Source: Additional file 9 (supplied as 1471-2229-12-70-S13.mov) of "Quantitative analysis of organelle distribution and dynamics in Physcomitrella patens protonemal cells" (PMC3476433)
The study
The authors use fluorescent protein fusions and chlorophyll autofluorescence to map and track Golgi dictyosomes, mitochondria, peroxisomes and chloroplasts in living protonemal filaments of the moss Physcomitrella patens, whose cells expand by tip growth.

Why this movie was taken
It belongs to the organelle motility set, filmed at the tip of growing caulonemal cells. The stable line expresses YFP-Man (YFP fused to the first 49 amino acids of soybean α-1,2-mannosidase), which marks Golgi dictyosomes, shown in green. No drug treatment is described. Single panel; each frame is a maximal projection of a confocal stack of 17 slices 1 µm apart, taken every 5 s for 5 min (printed clock 0 to 300 sec). Scale bar 5 µm.

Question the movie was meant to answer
How are the labelled organelles arranged near the cell tip, and how, if at all, do they move over 5 min?

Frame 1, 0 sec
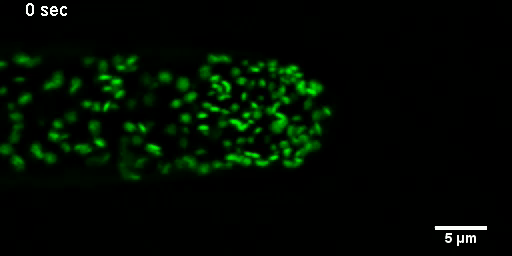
This is the apical cell of a moss caulonemal filament, which elongates only at its dome. Its Golgi is split into many separate stacks, the dictyosomes, marked here by YFP-Man lodged in their membranes. In plant cells generally, these stacks receive cargo from the ER, make pectins and hemicelluloses, and ship them in vesicles to the plasma membrane, while cellulose is made at the membrane itself. In flowering plants dictyosomes travel along actin, driven by myosins; how mobile they are in this cell is what the five-minute series will test.

At the start, the cell already has a polarised Golgi: dictyosomes crowd the last 13 µm or so, almost to the apex, and thin out behind. This probably places wall-making capacity close to where new wall is needed, though a single frame shows neither secretion nor growth. Short bars and rounder discs fit flattened stacks seen edge-on and face-on. Chains and curved clusters may be neighbouring stacks, but projecting the full depth can make separate ones appear joined. The dark gaps farther back are probably cytoplasm-poor vacuole or chloroplasts, neither of which is labelled, so dictyosomes there may be confined to the cytoplasm between them.

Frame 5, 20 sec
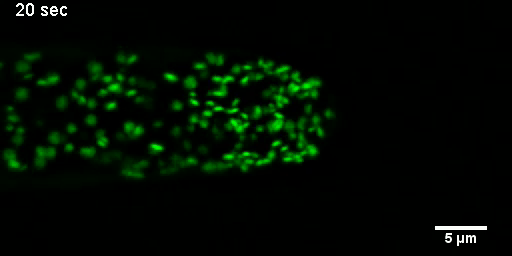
The dictyosomes move, but mostly as slow local jostling rather than streaming. Those that can be followed shift by about 1 µm or less in 20 s, so a few hundredths of a µm per second, with neighbours going in different directions. In flowering plants, stacks can run at several µm per second; 5 s sampling could miss brief dashes here, but sustained runs would have scrambled this pattern.

Stacks also turn and regroup. One behind the apical crowd changes from a disc to a short bar, probably tipping from face-on to edge-on. The curved cluster opens into a bent chain within about 10 s, which suggests loosely associated stacks rather than one rigid body. Between 10 and 20 s a gap 2–3 µm across widens within the crowd, perhaps as an unlabelled vacuole or chloroplast moves in.

The apical enrichment persists despite this mixing. Slow actin-based transport, tethering or diffusion could each contribute; without drugs, the movie cannot separate them.

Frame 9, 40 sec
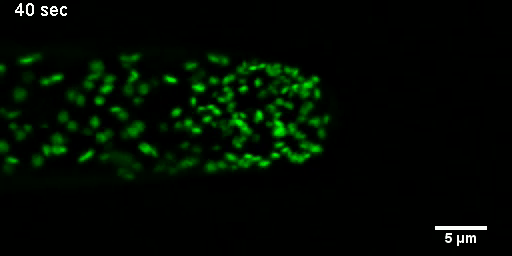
The Golgi keeps rearranging locally, still without streaming. One dictyosome behind the apical crowd mostly rocks in place. Another farther back turns while drifting about 1 µm away from the tip, mostly in the last 10 s. A broad disc at the rear of the crowd stays face-on until 35 s, then becomes a brighter, shorter bar by 40 s, probably tipping edge-on. Turning without much travel suggests the stacks are not rigidly anchored.

The gap within the crowd persists, and a second opens between the central chain and one flank by 30 s, then partly closes. Unlabelled organelles or vacuole pushing dictyosomes aside would fit both. Two stacks seen across the first gap may lie above or below it in the projection.

The apical crowding holds. No tip advance is visible, but caulonemata typically grow only tens of µm per hour, or roughly 0.1–0.2 µm in 20 s, so growth cannot be ruled out.

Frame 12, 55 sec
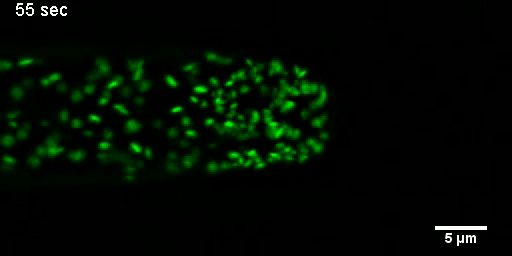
The dictyosomes still mostly wander locally, and their groupings come apart and re-form within 5–10 s. A long bar behind the apical crowd resolves into two stacks by 45 s, which then drift slightly farther from the tip as a pair, still separate at 55 s. They were probably two stacks lying end to end. Golgi can divide by splitting, but the projection cannot show whether these were ever one stack. A neighbour nearer the crowd mainly swivels in place.

Near the dome, an elongated dictyosome or small group appears to shift 1.5–2 µm along the apical margin, about 0.1 µm/s. That is faster than most neighbours but still slow, and crowding makes its identity uncertain. The central chain swings from oblique to nearly lengthwise between 50 and 55 s, while the gap beside it persists, again consistent with loosely associated stacks moving around unlabelled structures.

The apical enrichment holds, and the tip does not visibly advance.

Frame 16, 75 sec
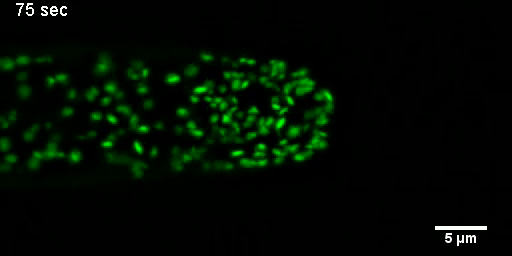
The dictyosomes next to the dome spread into a more continuous rim beneath it, while Golgi movement elsewhere stays slow and local. A stack at the extreme tip turns and shifts outward, accounting for most of the roughly 0.4 µm advance of the Golgi's leading edge, mainly between 55 and 60 s. The abrupt onset suggests stacks settling closer to the apical membrane, although growth could contribute; the wall and membrane are unlabelled.

Mobility differs between neighbours. A dictyosome at the rear of the crowd stays almost fixed, while several farther back move about 0.5 µm toward the tip. Local differences in tethering or actin contact could produce this mixture.

Within the crowd, a rounded signal resolves into separate slender bars at 70 s, more likely overlapping stacks separating or tipping edge-on than Golgi division. The main central gap persists as stacks rearrange around it, which favours an unlabelled body occupying that space over a chance opening between stacks.

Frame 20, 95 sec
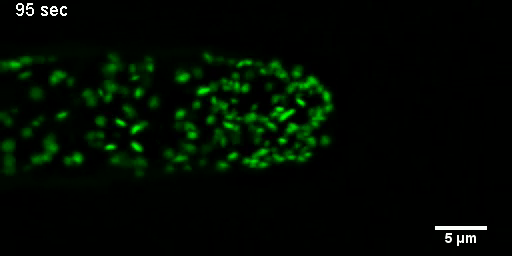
The Golgi keeps mixing locally, with neighbouring stacks following different rules: some pause, some creep and some stay put. Inside the dome, one short bar shifts about 1 µm toward the apex between 75 and 85 s, about 0.1 µm/s, then stalls to 95 s. Moving and then stopping suggests intermittent actin contact, or a push that ends, more than steady drift. Behind the crowd, a stack creeps about 0.7 µm tipward, while one only a few µm away holds position. A bright bar at the rear of the crowd also barely moves, so tethering probably varies stack by stack.

Beside the central gap, a bar lengthens and sharpens by 90 s, either one stack tipping edge-on or two aligning end to end. The gap itself persists, again favouring an unlabelled body there.

The broad shoulder cluster thins into an arc under the dome, but the Golgi's leading edge does not advance. That favours the earlier 0.4 µm shift being stack repositioning, although slow growth would be hard to detect in 20 s.

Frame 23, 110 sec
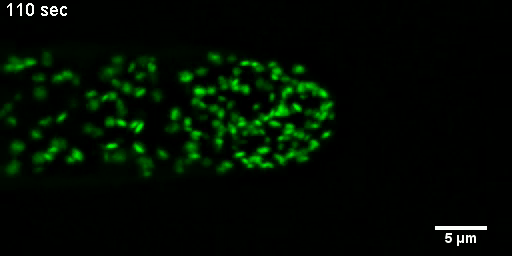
Dictyosomes continue to shift locally, and those around the persistent central gap gather along its apical side. The bar noted there draws up against its neighbours and by 110 s they form one compact wedge, continuous with an oblique chain running toward the dome. This is probably several stacks meeting or overlapping in projection rather than fusing. Strands of cytoplasm squeezed between unlabelled bodies would line stacks up this way, as could an actin bundle. A smaller gap also clears on the far side of the chain.

A short bar inside the dome drifts about 0.6 µm sideways and rearward by 105 s, then pauses, so stacks here are not simply swept toward the apex. At the opposite shoulder, a disc moves about 0.7 µm along the margin toward the apex and becomes bar-like by 110 s, probably tipping edge-on.

Behind the crowd, two bars barely move, again suggesting variable tethering. Apical enrichment holds, with no clear advance of the Golgi's leading edge.

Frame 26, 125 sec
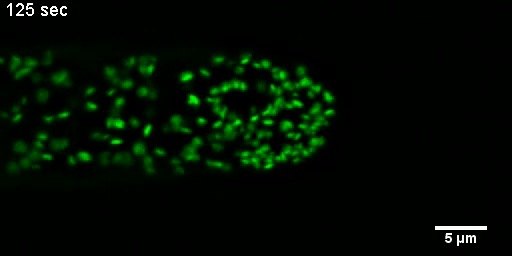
Dictyosomes now line the central gap more clearly, strengthening the case that an unlabelled body occupies it. By 115 s, stacks on its flank-facing side join into a curved row that lasts to 125 s. The small stack seen within the gap is lost from view by 120 s, leaving a clearing about 5 by 2 µm. Single chloroplasts in a comparable caulonemal cell filmed for the same study are mostly 2–4 µm long and 1.6–3 µm wide, so one large chloroplast, two side by side or a vacuole could all fit; stacks probably line up in the thin cytoplasm around it.

The compact wedge loosens into distinguishable stacks by 125 s, supporting overlap rather than fusion. At the rear of the crowd, one stack appears to leave its neighbour and move about 1 µm rearward and sideways, while the neighbour stays with the row. Farther back, a bar turns and advances about 1 µm tipward, mostly between 115 and 120 s, then nearly stops, consistent with brief actin-based transport or a passing push.

The Golgi's leading edge stays put and apical enrichment holds.

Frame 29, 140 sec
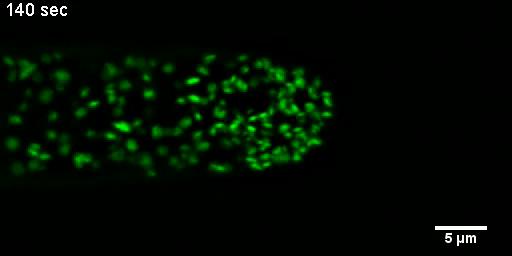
The Golgi keeps regrouping in place, and the stacks lining the central gap change while the gap itself lasts. The curved row on its flank-facing side starts to break up by 130 s. By 140 s it is a compact group, with at least one stack left separate to the rear. The gap therefore does not depend on that row, which again fits an unlabelled chloroplast or vacuole that stacks line only loosely.

At the rear of the crowd, a compact disc becomes a bar about 2 µm long by 130 s. Tipping should not lengthen a single stack this much, so two overlapping stacks probably slid apart or lined up end to end. Its neighbour nearer the flank swings lengthwise while creeping only about 0.6 µm. Farther back, a bar appears to move nearly 1 µm tipward and joins a lengthwise row, perhaps along a cytoplasmic strand.

A small clearing opens inside the dome by 135–140 s as stacks shift aside, but the Golgi's leading edge does not advance.

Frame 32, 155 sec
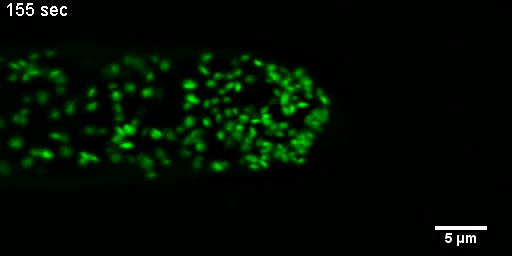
The Golgi breaks up one local cluster and builds another. The compact group beside the central gap splits by 145 s, strings out into an oblique chain by 150 s and is a scatter of separate small stacks by 155 s, so it was only a temporary gathering. The gap stays open but looks rounder, about 4 by 3 µm; the unlabelled body may be turning, or the stacks around it may have shifted.

At the extreme apex, separate bars at 140 s give way to a broad patch about 2 µm across by 155 s, probably stacks converging or overlapping in projection, while a clearing lies just behind it. The Golgi's leading edge sits about 0.3 µm farther back after 150 s. Cell growth would not reverse like this, so stack repositioning probably dominates such small shifts.

Well behind the crowd, a disc drifts about 0.4 µm away from the tip while becoming a bright bar, probably tipping edge-on. Two bars at the crowd's rear and one along the flank barely move, again suggesting uneven tethering.

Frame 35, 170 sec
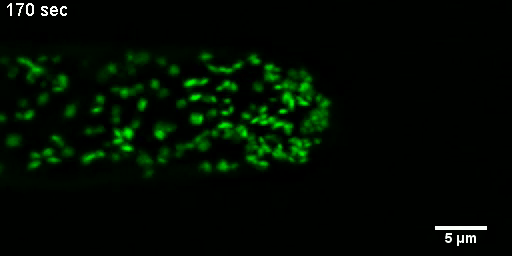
Behind the apical crowd, dictyosomes line up into rows within 10–15 s, so their local wandering can still produce order. Near one flank, separate stacks close up between 155 and 165 s into an arc about 3.5 µm long, bowed toward the cell axis as if following an unlabelled chloroplast or vacuole. Two short lengthwise rows form beside it, and an oblique chain 4–5 µm long is joined up by 170 s. Narrow cytoplasmic strands or actin bundles could align them; neither is visible.

Within one row, a stack creeps about 0.6 µm rearward to meet a nearly stationary bar. Nearby, two discs give way to one broad disc by 165 s, probably overlapping in projection rather than fusing. Farther back, a stack moves about 1 µm toward the cell axis, mostly between 160 and 165 s, then slows, another brief start-and-stop movement.

The central gap narrows as stacks encroach on it. At the apex, the broad patch now shows several small stacks, supporting convergence, while the Golgi's leading edge barely changes. A very dim cap of signal, like the haze along the flanks, now extends about 1 µm beyond the stacks. It is probably apical cytoplasm or the cell surface, so the Golgi's front need not be the cell's front.

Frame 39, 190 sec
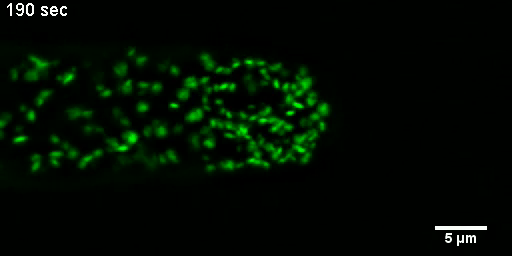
The Golgi reopens space around the central gap: by 180 s dictyosomes form a loose ring around a clearing about 4–5 µm across, with only faint signal inside, and the ring lasts to 190 s. The narrowing seen at 170 s was therefore temporary. An unlabelled chloroplast or vacuole shifting into view could push stacks aside, and the faint stack probably lies above or below it.

The rows behind the crowd prove short-lived. The flank arc loosens by 180 s, and its tipward members join a line along the ring's outer side. The oblique chain breaks by 175 s. One lengthwise row also splits: its rear stack becomes a disc and moves about 1.3 µm away from the tip between 180 and 190 s, roughly 0.13 µm/s. A smaller neighbour moves nearly 1 µm the same way, while a large disc beside them barely shifts. Shared actin or local flow could carry the pair, with tethering holding the disc.

At the apex, the broad patch thins into separate stacks along the dome, but the leading edge stays put.

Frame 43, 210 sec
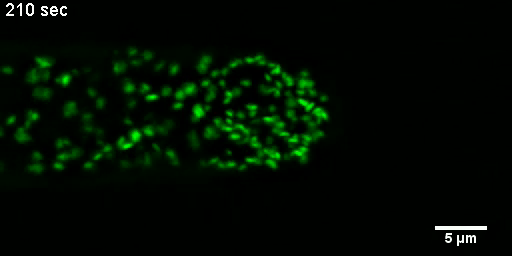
The central clearing fills in while its outer rim holds: stacks enter the projected gap from its rear edge as the line along its flank side tightens into a smooth arc. The row at the rear edge dips inward by 195 s, bunches by 200 s and has partly scattered by 210 s. The intact arc suggests an unlabelled body may still be there, with dictyosomes passing above or below it, although stacks entering space it has vacated would look similar.

Behind the crowd, a disc that seems to be the same stack moves about 1.3 µm toward the flank between 190 and 200 s, at a fairly even 0.12–0.14 µm/s, then slows and becomes a bar by 210 s. A large stack at the crowd's rear shifts under 0.5 µm, consistent with uneven tethering. Farther back, a bar turns into a dimmer disc by 205 s with little travel, probably tipping face-on, and an oblique chain about 7 µm long becomes more continuous.

The Golgi's leading edge does not advance, but the dim cap beyond it now ends about 1.7 µm ahead of the stacks. The tip may therefore be creeping forward without its Golgi, although so faint a signal could also simply be brightening.

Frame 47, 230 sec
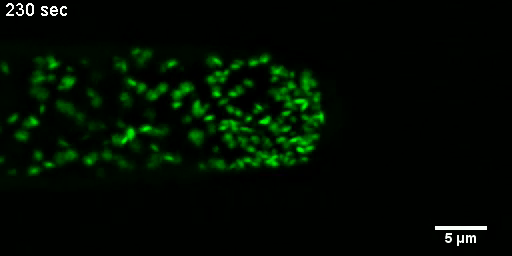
The Golgi keeps its central clearing open while the rim around it breaks up. Stacks on the smooth flank arc drift apart, leaving an obvious break toward the apex by 225 s. Yet stacks inside the clearing hold an oblique chain, the foremost shifting about 0.5 µm or less in 20 s. They are therefore not simply passing through; they may be held in a cytoplasmic strand, or in thin cytoplasm above or below an unlabelled body.

At the crowd's rear, one disc moves about 1.4 µm away from the tip and meets a dimmer neighbour. A single broad disc remains by 230 s, probably overlap rather than fusion. Toward the opposite flank, a small stack creeps about 1.3 µm rearward, roughly 0.07 µm/s, as others gather into a denser band along that side. The long oblique chain farther back also breaks.

Apical enrichment holds, but the Golgi's leading edge sits about 0.4 µm farther back, which must be stack repositioning. It does not show that the tip has stopped: the dim cap beyond the dome has brightened and now ends nearly 2 µm ahead of the stacks, leaving the extreme apex free of dictyosomes.

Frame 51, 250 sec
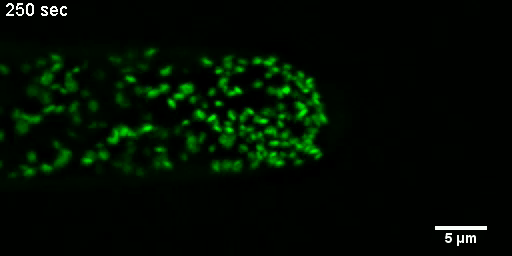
The Golgi reshapes its central clearing as the oblique chain inside it comes apart. The chain's foremost stack moves about 0.7 µm tipward between 240 and 245 s, then stops, while its two partners stay and meet stacks on the clearing's rear rim. Stacks held together for over 20 s can therefore still part in one brief step, suggesting loose association and separate transport or tethering. The clearing becomes a lengthwise band toward the cell axis plus a smaller space near the flank. An unlabelled body turning or shifting could cause this, as could stacks moving above or below it.

The broad disc at the crowd's rear resolves into a brighter and a dimmer stack by 235 s, supporting overlap rather than fusion. The dense flank band breaks, leaving three nearly stationary stacks in a row. Far behind the crowd, stacks join by 245 s into a lengthwise strand about 6 µm long, probably following a cytoplasmic strand past the vacuole.

Shoulder stacks thin into an arc under the dome. The Golgi's leading edge regains about 0.3 µm, mostly by 235 s, reversing its earlier retreat, so it reports stack repositioning. The dim cap still ends about 2 µm beyond it.

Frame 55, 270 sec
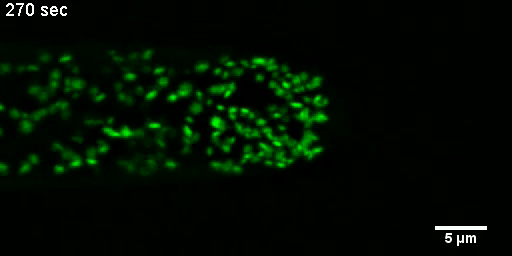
The Golgi restores a single, rounder clearing, about 4 µm across, so the split seen at 250 s was temporary. Dictyosomes on its apical side gather into a short column by 260 s, then spread along that rim, while those at its rear line up lengthwise. One small stack inside the clearing shifts only about 0.6 µm, perhaps held above or below an unlabelled body.

At the crowd's rear, neighbouring stacks appear to converge into a bright, compact signal by 255 s that then stays almost fixed, and the three-stack flank row persists, both consistent with local tethering. Farther back, a bar moves about 0.8 µm tipward by 255 s, then stalls, and the oblique row behind it becomes nearly continuous for about 6 µm by 260 s. With the strand far behind the crowd also persisting, dictyosomes there now run in lines, probably along cytoplasmic strands or actin.

Under the dome, the near-continuous arc breaks into clusters as a small clearing opens behind it by 265 s. Shoulder stacks shift outward about 0.7–0.9 µm, but the Golgi's leading edge barely changes, and the dim cap ends about 2 µm ahead of it. The stacks' front is therefore a poor gauge of growth.

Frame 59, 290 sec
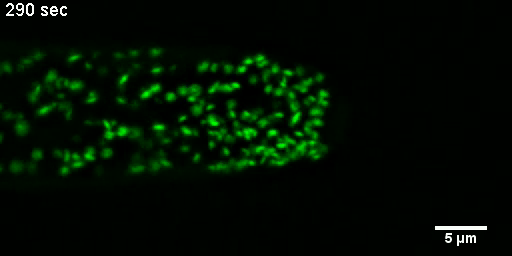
The Golgi near the dome sorts briefly into two layers. The small clearing under the dome closes by 280 s as stacks move into it. By 285–290 s one row of dictyosomes borders the apical side of the central clearing, and another lines the dome. The central clearing persists, now reaching slightly farther tipward. Its small inner stack wanders less than 1 µm, still consistent with confinement above or below an unlabelled body.

The bright signal at the crowd's rear stays nearly fixed until 285 s, then resolves into smaller stacks, supporting overlap rather than fusion. Just behind the clearing, a bar divides into two groups by 280 s and realigns into a row about 3 µm long by 290 s, so alignment is readily reversible. Stacks along one flank close into a band about 11 µm long, perhaps in peripheral cytoplasm or along actin. Farther back, an oblique chain breaks by 280 s.

The Golgi's leading edge does not advance, while apical enrichment survives all this exchange of neighbours. The dim cap still ends about 2 µm ahead of the stacks, so the apex itself probably lies well beyond them.

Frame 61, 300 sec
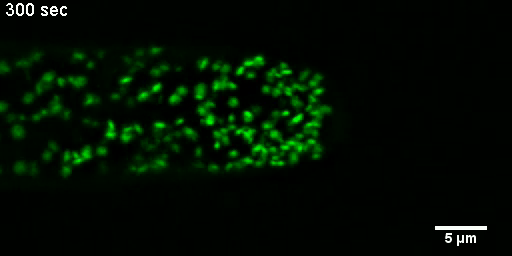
The Golgi ends the series still exchanging neighbours. The row between the central clearing and the dome holds to 295 s, then breaks by 300 s: one bright bar tilts almost in place while stacks beside it separate. The long flank band also splits at its rear by 295 s, so both layouts were temporary. The clearing's inner stack rounds into a disc, probably turning face-on, but shifts less than 0.5 µm.

One stack at the apex pushes out about 0.3 µm after 295 s while the rest of the rim stays put, which favours repositioning over growth. Over five minutes such shifts have nearly cancelled, although caulonemal growth of about 20 µm per hour (PMC6482432) would have added about 1.7 µm. The dim cap beyond the stacks tells a different story: its outer edge moved out roughly 0.8 µm from about 30 to 280 s, while the haze along the flanks held its place. The tip was probably still growing, perhaps more slowly than usual, with its Golgi lagging; the cap also brightened, so this stays uncertain.

Overall, dictyosomes stay concentrated apically while individuals wander, turn and take brief steps, usually at 0.2 µm/s or less. Maintained polarity with mobile members suggests local transport plus confinement; the mechanism remains untested here.

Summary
In this caulonemal apical cell the Golgi is many separate dictyosomes, marked by YFP-Man. Plant dictyosomes generally make matrix polysaccharides and send them to the plasma membrane, so crowding near the dome probably keeps wall supply close to the growth site. Secretion itself is not visible.

Stacks fill the last 12–13 µm densely at 0 s and still do at 300 s, although neighbours are constantly exchanged. Those that can be followed shift about 0.5 µm in 20 s and 1 µm in 100 s, like a confined, random walk rather than streaming; single 5 s steps are typically about 0.05 µm/s and seldom above 0.2 µm/s. The crowd shows no net drift, while stacks farthest back creep 1–2 µm tipward. Groupings are temporary: a compact group beside the central gap scatters by 155 s, rows behind the crowd form by 170 s and break by 190 s, and the chain inside the clearing comes apart by 250 s. Far behind the crowd, stacks line up in strands about 6 µm long between 245 and 270 s. A central clearing opens by 15–20 s and, though partly filled at times, keeps its place. The Golgi's leading edge shifts by under 1 µm either way and ends about where it began, while a dim cap extends beyond it. Local transport plus loose confinement could maintain this polarity.

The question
Dictyosomes are concentrated behind the dome, sparser farther back, and arranged around unlabelled spaces. The 0, 75, 155, 230 and 300 s frames all show this, so arrangement is answered clearly for this one cell. Motility is answered partly. Stacks do move, slowly and in varied directions, with stops (75–95 s), brief directed moves (190–200 s, about 0.13 µm/s) and nearly stationary neighbours. Sampling every 5 s could miss short dashes, crowding makes identities uncertain, and projection hides movement in depth. Speeds are therefore estimates from stacks that could be followed. Without drugs or an actin marker, the movie does not show what drives or holds them.

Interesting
1. The central clearing stays within about 1 µm of the same place from about 20 to 300 s while its bordering stacks change, and it stays far emptier than independently shuffled frames would leave any such spot. I am confident that something excludes stacks there, but not what. At 4–5 µm it exceeds most single chloroplasts in the study's chloroplast movie (about 2–4 µm long), so a vacuole or paired chloroplasts are as likely as one chloroplast. Chlorophyll autofluorescence plus a tonoplast marker, viewed slice by slice, would tell.

2. The Golgi's front makes no net advance, although caulonemal growth of about 20 µm per hour (PMC6482432) would add about 1.7 µm in five minutes. Yet a very dim cap ahead of the stacks, faint early and clear after about 150 s, moves its outer edge out by roughly 0.8 µm and ends about 2 µm beyond them, while the flank haze stays put. The tip probably grew slowly and left its Golgi behind, but brightening of the cap or a focus change could mimic this. Confidence is moderate that the Golgi front does not track the tip and low for the rate. Brightfield or a wall dye over an hour would settle it.

3. Dictyosomes behind the crowd look slightly larger than apical ones (by about 10–20% at similar brightness) but no rounder. Stacks may differ in size or activity along the cell, but orientation, overlap or blur could explain it, so confidence is low. Electron tomography or super-resolution with cis and trans markers would test it.

